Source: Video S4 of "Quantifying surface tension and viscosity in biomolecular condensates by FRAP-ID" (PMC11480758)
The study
The authors develop a method combining atomic force microscopy and fluorescence microscopy to measure the surface tension and viscosity of liquid-like protein condensates in vitro. The test material is the purified prion-like domain of the protein EARLY FLOWERING 3 (ELF3) tagged with GFP, which phase-separates into droplets when the pH is lowered. There are no cells.

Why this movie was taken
It belongs to a separate, optical comparison experiment, without the force probe, in which droplets are watched in solution and their outline is followed over time to estimate the ratio of viscosity to surface tension. Protein and salt conditions differ slightly from the main experiments. Single grey-scale fluorescence panel; bright means GFP-tagged protein. The printed clock runs from 0 to 14 sec over 148 frames (about 0.1 s per frame if evenly spaced). Scale bar 3 µm. The edges of the image are tilted within the frame at the end; the paper text does not explain this, and it may be image processing.

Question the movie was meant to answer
How do the shape and arrangement of the fluorescent droplet material change over time, if at all, and how quickly?

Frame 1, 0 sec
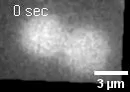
The GFP-tagged ELF3 prion-like domain has separated into a protein-rich dense phase, seen as two bright droplets, and a surrounding dilute phase that probably supplies part of the dimmer background, along with out-of-focus light. In plants, ELF3 is a clock protein, and its prion-like domain has been linked to temperature-sensitive condensation. Here the purified domain is alone, so no cell machinery can move or remodel it. Many weak, short-lived contacts between chains probably hold the dense phase together while letting molecules rearrange.

Molecules at the surface have fewer such partners, so surface tension favours the smallest area. If two liquid droplets join, this tension pulls them towards one sphere, while viscosity resists the flow. The relaxation time, scaled by droplet size, gives the ratio of viscosity to surface tension, but neither value alone.

At 0 sec the droplets, each roughly 3.5 to 4 µm across, appear to have just begun to merge. A bright bridge joins them, narrower than either droplet, with notches on both sides, so the pair is still far from its lowest-area shape. Blur could also make two merely touching droplets look bridged; a widening neck and rounding outline would show that material is truly flowing between them.

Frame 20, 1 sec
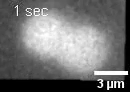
The two droplets have now joined into one body of dense phase, and surface tension is pulling it towards a more compact shape. The neck is now only slightly narrower than the lobes, the notches beside it are shallower, and protein fluorescence is continuous across the former boundary. In the first half second or so the contact stayed narrow and looked dimmer than the lobes, so the bridge at 0 sec was probably partly blur; most of the filling came after the clock reached 1 sec.

The neck probably fills first because its inward-curved surface has lower pressure than the rounded ends, drawing dense phase in from both lobes. The far ends have drawn in only slightly, so the body is still elongated.

This flow argues against two rigid aggregates merely touching. That it takes around a second over a few micrometres suggests high viscosity relative to surface tension, though elastic resistance could still stop full rounding.

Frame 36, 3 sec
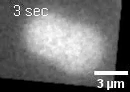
The fused ELF3 condensate keeps relaxing as a single liquid body, now by shortening along its long axis as well as filling its waist. The waist has thickened from about 3.8 to 4.2 µm while the body has shortened from roughly 7.7 to 7.1 µm, leaving a blunt oval. A shallow dent still marks the waist, so the two-lobed origin is not quite erased. Both changes build steadily through the interval.

With the sharply curved neck nearly gone, the remaining pressure differences are probably smaller: the more curved ends push dense phase towards the flatter middle, so elongation is lost more slowly than before. The body is approaching the late stage that, in other liquid condensates, is usually fitted with an exponential decay of elongation.

The tilting image edges may reflect rotation applied to hold a freely turning droplet steady. If it also tips out of the focal plane, some shortening could be apparent, but tipping alone would not easily erase the notches. Whether it fully rounds remains open.

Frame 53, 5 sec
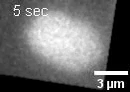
The fused ELF3 condensate is completing the change from two joined lobes to a single smooth ellipse, as surface tension removes the last traces of the neck. Both flanks now bow gently outward, and the middle has widened from about 4.2 to 4.5 µm. The long axis has also shortened by roughly half a micrometre, so the length-to-width ratio eases from about 1.6 to 1.45.

With no inward-curved surface left, only the modest pressure difference between tighter ends and flatter flanks should drive flow, which probably explains why each second now removes a little less elongation. As a fraction of what remains, though, the loss is as fast as before, with a decay time near 5 sec. Growing elastic resistance would have slowed it, so none is apparent yet. Tipping of the droplet could shorten its image but would not by itself fill the waist. The even fluorescence cannot show whether the two droplets' molecules have mixed, because both carried GFP.

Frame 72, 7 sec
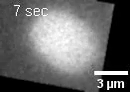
Surface tension is still rounding the fused ELF3 condensate, now by drawing in its ends while the middle swells. From 5 to 7 sec the ellipse shortens from about 7 to 6.5 µm and widens by about a quarter of a micrometre, so its length-to-width ratio falls from about 1.45 to 1.3. The trend builds gradually.

Dense phase is probably flowing from the more curved ends into the flanks. Shortening and widening together, with the shortening larger, fit redistribution of a roughly constant volume. Tipping of an elongated droplet would shorten its image without widening it, and loss of protein to the dilute phase would not thicken the middle.

Continued rounding argues against growing elasticity having stalled the body, though weak elasticity could still leave it slightly oval. The pace gives a relaxation time of about 4.5 sec, so very roughly a viscosity-to-surface-tension ratio around a second per micrometre.

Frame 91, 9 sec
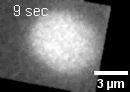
The fused ELF3 condensate is still rounding up, but more gently, as the surface-tension drive fades near its lowest-area shape. From 7 to 9 sec its ends draw in by about 0.2 µm and its flanks fill by about 0.3 µm, so the length-to-width ratio eases from about 1.3 to 1.17. Both changes are small but larger than the outline's flicker.

The excess elongation has gone from about 0.45 at 5 sec to 0.3 and now under 0.2. This fits an exponential decay over about 4 sec and supports the rough estimate of a second per micrometre. Nothing yet shows elastic arrest, though a small residual oval would be hard to rule out.

Two droplets of 3.5 to 4 µm should merge into a sphere of 4.5 to 5 µm, yet this body looks broader. Blur probably inflates it; flattening against an unseen surface is another possibility.

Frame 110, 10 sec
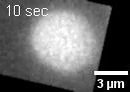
The fused ELF3 condensate has come close to its round, lowest-area shape, and the last step is small. Between 9 and 10 sec its flatter flanks bow out by about 0.1 µm while the longer axis draws in by about 0.2 µm, leaving a length-to-width ratio of about 1.12. The change is slight, but it runs steadily in the same direction as the earlier trend.

With curvature now nearly even around the edge, pressure differences inside the droplet are probably almost gone and little flow remains to be driven. An excess elongation near 0.1 is about what the earlier decay over roughly 4 sec would predict, so simple viscous relaxation still suffices. A small permanent oval held by elasticity would look the same at this blur; only watching whether the shape levels off could tell them apart.

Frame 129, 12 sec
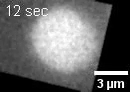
The fused ELF3 condensate is still rounding very slowly, because an almost evenly curved surface leaves little pressure difference to drive flow. From 10 to 12 sec its narrower axis widens by about 0.1 µm while the longer one stays near 6.1 µm, taking the length-to-width ratio from about 1.12 to 1.09. The step is too small to see between neighbouring moments, but it is steady.

An excess elongation of 0.09 is slightly above the 0.06 to 0.08 that a 4 sec decay predicts. That gap is too small to establish elastic resistance. Widening without matching shortening is not what rounding at constant volume should give; the droplet may be turning, flattening slightly or changing focus. It neither shrinks nor dims clearly, so there is no sign that protein loss to the dilute phase shaped this stage. Its grainy interior reshuffles at every moment, which suggests camera noise rather than protein clusters.

For two equal viscous droplets, theory used for other condensates sets the fusion time at about twice the ratio times the radius (PMC8514506), giving a little over 1 second per micrometre here. Treating the late body as one relaxing drop gives nearer 2.

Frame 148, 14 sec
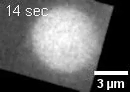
The fused ELF3 condensate comes very near its lowest-area shape but is still rounding slightly as the movie ends. From 12 to 14 sec its narrower axis widens by another 0.1 µm or so while the longer one holds at about 6.1 µm, so the length-to-width ratio falls from about 1.09 to 1.06. Widening without shortening again suggests that slight flattening, turning or a focus change adds to any flow.

Because the elongation keeps falling at about its earlier fractional rate, no elastic arrest is visible. Any elasticity in the ELF3 network is too weak, or relaxes too quickly, to preserve the two-lobed shape against surface tension. A very small remnant would still be hidden. Over the whole movie, the neck filled within the first few seconds and nearly nine tenths of the elongation was gone by about 10 sec, which fits viscous coalescence. The relaxation gives only the viscosity-to-surface-tension ratio, roughly 1 to 2 seconds per micrometre by my estimate. Separating the two needs an independent measurement, such as one of force.

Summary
The purified ELF3 prion-like domain, tagged with GFP, forms a dense liquid phase with no cell machinery to reshape it. Surface tension pulls joined droplets towards the smallest surface, and viscosity sets the pace. At 0 sec two droplets, each about 3.5 to 4 µm across, met at a narrow neck that blur may have exaggerated. Between 1 and 3 sec the neck mostly filled and the pair became one blunt oval with a shallow dent, probably because its inward-curved surface drew dense phase in from both lobes. By 5 sec the outline was a smooth ellipse about 1.45 times longer than wide. It then shortened and widened together, reaching ratios of about 1.3 at 7 sec and 1.12 at 10 sec. From 10 to 14 sec the condensate kept rounding slowly, to a ratio of about 1.06 and a width near 6 µm, without a clear plateau. The slowing fits viscous relaxation as curvature differences faded, with an exponential time of roughly 4 to 5 sec once the neck was gone.

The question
The movie clearly answers how shape and arrangement change: two droplets become one nearly round body. The frames at 0 and 3 sec show the two-lobed shape being lost, 7 sec shows the ellipse filling out, and 10 and 14 sec show the slow final rounding. Nearly nine tenths of the elongation goes in about 10 sec. The rate is answered only partly. My estimate puts the ratio of viscosity to surface tension at roughly 1 to 2 seconds per micrometre, limited by the blurred edge, the uncertain true radius, the choice of model and a single fusion event. In other condensates, slow shear relaxation made fusion time an unreliable guide to this ratio (PMC8514506). The movie cannot give viscosity or surface tension separately, exclude a slight elastic remnant, or show molecular mixing.

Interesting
1. The condensate's visible area falls less than merging spheres of constant volume require. It drops by roughly a tenth by 8 sec, then regains about 5% as the narrower axis widens without the longer one shortening. A fall of about a fifth is expected, and two 4 µm droplets should give a sphere near 5 µm, yet the final body is almost 6 µm wide. It may be flattening on a surface, or turning, focus and blur may mislead. Moderately sure of the mismatch, unsure of the cause. Test: three-dimensional stacks on coated and uncoated glass.

2. One droplet is slightly brighter at 0 sec, and that side of the fused body stays brighter by a similar amount to the end. Uneven illumination, a tilted body or slow mixing of unequal droplets could each do this. Sure of the difference, unsure of the cause. Test: confocal imaging through depth, or fusing droplets tagged in two colours, which would also reveal mixing.

3. The condensate kept no obvious memory of its two lobes, so any network elasticity was weak or relaxed within seconds. Fairly sure for these droplets at this age. The ELF3 prion-like domain can also pass from a liquid phase to a hydrogel on warming (PMC13431640); test by repeating fusion after hours, or at different temperatures and pH.

